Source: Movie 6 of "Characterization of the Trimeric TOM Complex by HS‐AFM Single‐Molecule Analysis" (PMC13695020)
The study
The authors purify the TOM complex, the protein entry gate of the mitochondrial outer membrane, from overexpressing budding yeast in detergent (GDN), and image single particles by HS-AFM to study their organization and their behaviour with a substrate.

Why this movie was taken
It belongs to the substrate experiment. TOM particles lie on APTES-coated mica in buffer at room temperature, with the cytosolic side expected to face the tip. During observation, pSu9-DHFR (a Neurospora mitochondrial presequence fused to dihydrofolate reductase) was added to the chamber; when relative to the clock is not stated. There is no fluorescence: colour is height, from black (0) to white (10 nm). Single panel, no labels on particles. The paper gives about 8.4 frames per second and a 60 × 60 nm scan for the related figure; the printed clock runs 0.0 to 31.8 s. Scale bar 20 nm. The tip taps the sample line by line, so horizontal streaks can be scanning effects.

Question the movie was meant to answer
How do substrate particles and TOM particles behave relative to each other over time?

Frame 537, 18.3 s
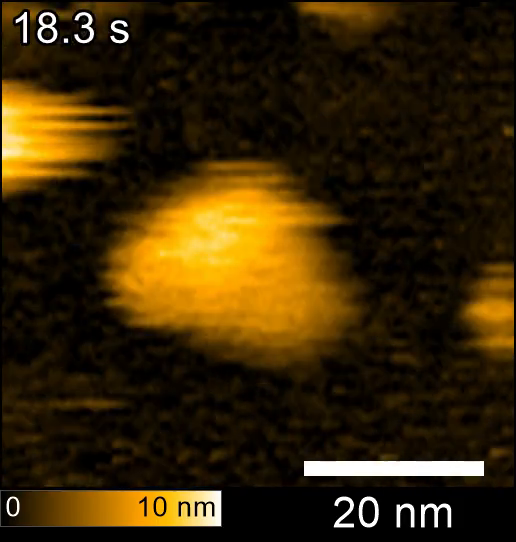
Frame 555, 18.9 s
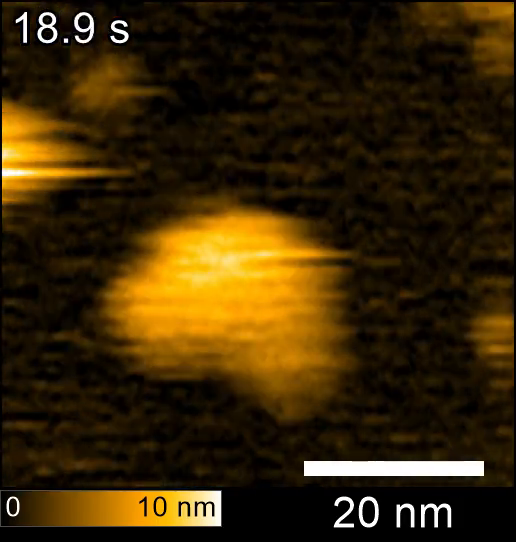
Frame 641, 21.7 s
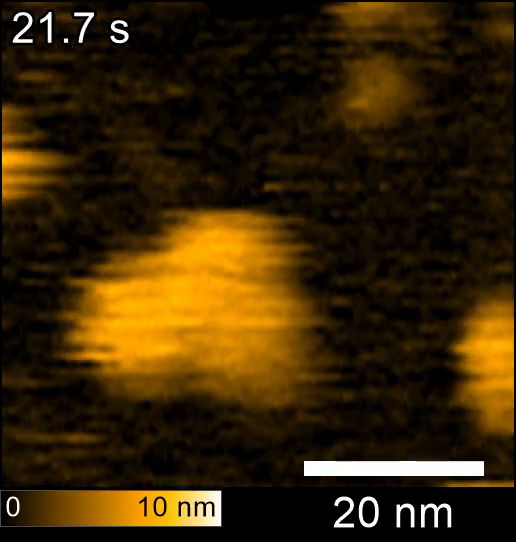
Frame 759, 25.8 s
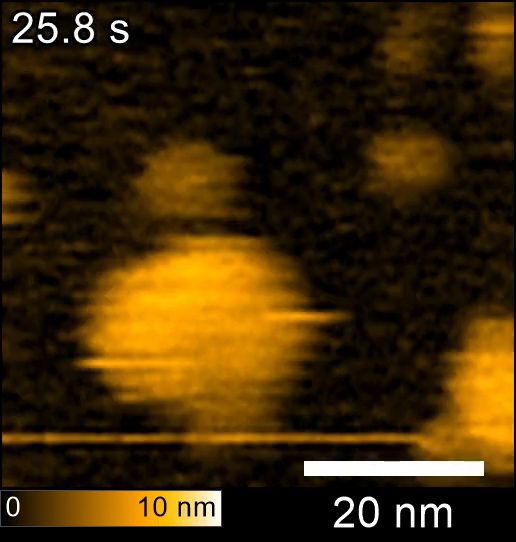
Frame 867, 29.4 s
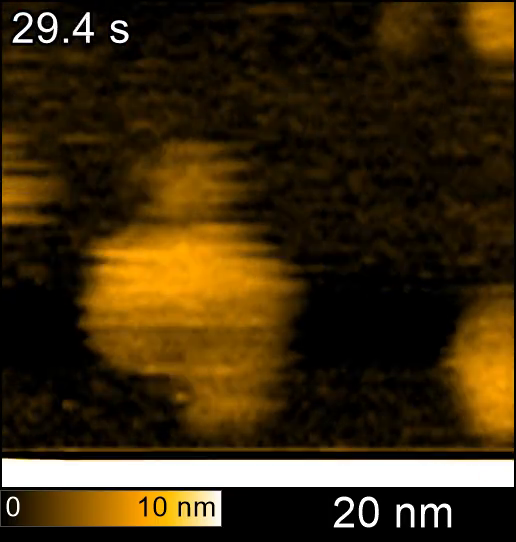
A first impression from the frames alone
A low lobe stays on TOM for over 10 s while rim visitors come and go. Seen: a low shoulder at 18.3 s becomes a notched lobe at 18.9 s. It is less distinct at about 19.5 s and is a low sector around 20.3-21.7 s. From 25.4 s to the end it is a distinct lobe about 10 nm wide and 4 nm high. At 30.2 s it hangs by a thinner connection and shifts slightly, but it does not clearly leave. Its size matches the mobile small particles, yet no scan shows one arriving there, and it outlasts every rim contact. Inference: it could be a firmly held pSu9-DHFR whose presequence is engaged while the folded DHFR stays outside, a flexible receptor domain swung outward, or displaced detergent. The background does not predict a stable lateral lobe. Low lobes on TOM in the paper's Movie 1, as recorded in the earlier summary, favour a TOM part or detergent.

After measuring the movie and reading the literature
Low side lobe on a flattening TOM particle
In this AFM movie one mitochondrial import complex flattens and a low lobe about 3 nm high stays on its lower side for at least 13 s; it may be part of the complex splaying out under the scanning tip rather than a held substrate, but the movie cannot identify it.

What this movie cannot settle comes first. No file here offers the same settings without substrate, DHFR lacking a presequence, a label, or a varied tapping force, and a co-motion test was inconclusive, leaning against firm attachment. The identity and cause of the lobe are untested.

What is seen: on one TOM particle, the gate for proteins entering mitochondria, a low shelf lies on the lower side in 115 of 115 usable scans after 18 s. It can be followed back to a faint stub near 14 s. It is about 3 nm high, not 4, and its angle wanders between about 45 and 82 degrees. It is not a fast-axis streak.

Two parts of the first description weaken. The size match with mobile particles holds only for height; the exposed area is about twice theirs, including TOM's skirt. And long residence is not special to the lobe: a small particle is present above TOM from about 23 s to the end, at least 7 s.

The lobe appears as TOM changes. Core height falls from 7.1 to about 5.5 nm at a similar footprint, and the volume with the lobe shows no gain. The outline turns heart-shaped or triangular. The paper reports that tapping deforms TOM with and without substrate, and its Fig 5 legend names deformation intermediates. I infer that a splayed part of TOM or its detergent belt is the best single reading, at about 50%.

Evidence against it is real. Neither of the two TOM-alone movies shows a long-lived low lobe, only brief ones in Movie 1 and bent shapes in Movie 3. TOM's height partly recovered at 18-20 s, just when the lobe was first notched. The volume fall is small when compared with the first 5 s. The lobe's position is steadier in the laboratory frame than relative to TOM.

Held substrate is possible, at about 28%. A small particle at lower right at 13.6-13.8 s vanishes just before the stub, so the claim that nothing arrived is not secure, and cryo-EM places presequences in Tom40 and at Tom20. One extra small protein would be lost in the volume scatter. Something resting on mica beside TOM takes about 17%. Tom70 is excluded because it was lost in purification.

The text I read does not describe this lobe; the figures could not be opened. Because the paper scores association by unresolved overlap, a TOM lobe could in principle be counted as substrate. Whether that happened is unknown. This is a caution from one particle, not a discovery.

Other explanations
1. Held pSu9-DHFR, about 28%. For: similar height (about 3 vs 3.5 nm); substrate-experiment movie; a small particle at lower right at 13.64-13.78 s is gone at 13.93 s, before the stub at 14.07 s, so arrival is not excluded; cryo-EM shows presequence in Tom40 pores and at Tom20. Against: no capture resolved; no volume gain; exposed area about twice a free particle's; no DHFR identity test. 
2. Particle or detergent resting on mica beside TOM, about 17%. For: buffer has 0.01% GDN; lobe x scatter 1.10 nm in the lab frame vs 1.71 relative to TOM; weak step correlation (0.47 in x, 0.23 in y, n=44); the upper particle stays >=7 s with a visible gap in some scans. Against: angle drift, near-continuous contact. These data also fit a part of TOM stuck to mica.
3. Scan or feedback artefact, about 5%. Against: >100 scans, changing angle, not a fast-axis streak. No retrace or rotated scan exists to test it.
Receptor domain outward: Tom70 was lost in purification; Tom20/Tom22 untested, counted within the best explanation.

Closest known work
Nearest, opened: PMC13695020 (source). Same: this movie, deformation into lobes under tapping, substrate contacts. Left as new: only that one low lobe stays >=13 s on one particle while it flattens, identity unknown.
PMC12305020 (opened, passages): C. thermophilum TOM with presequence bound in Tom40 pores and at Tom20; same binding idea; peptide without DHFR, static, central sites.
PMC7496922 (opened, passages): HS-AFM tip disrupts streptavidin-biotin; same kind of tip effect, different molecules.
PMC10450662 and PMC9114391 (search openings only, not opened): N. crassa TOM with preprotein and two Tom20 conformations; stop-and-go TOM core diffusion.
One search for HS-AFM of TOM returned only the source as a TOM study; a limited search.

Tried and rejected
4 nm lobe height rejected (about 3 nm). Co-motion of lobe and TOM inconclusive, leaning against firm attachment. Counts of isolated low particles in Movie 1 (6 in 233 scans) and Movie 2 (3 in 52) are not comparable because crops differ, and some may be fragments. Tom70 rejected (lost). The 15.2 s feedback band as sole cause rejected: the stub and height loss begin before it, though it may have contributed to the later flattening.

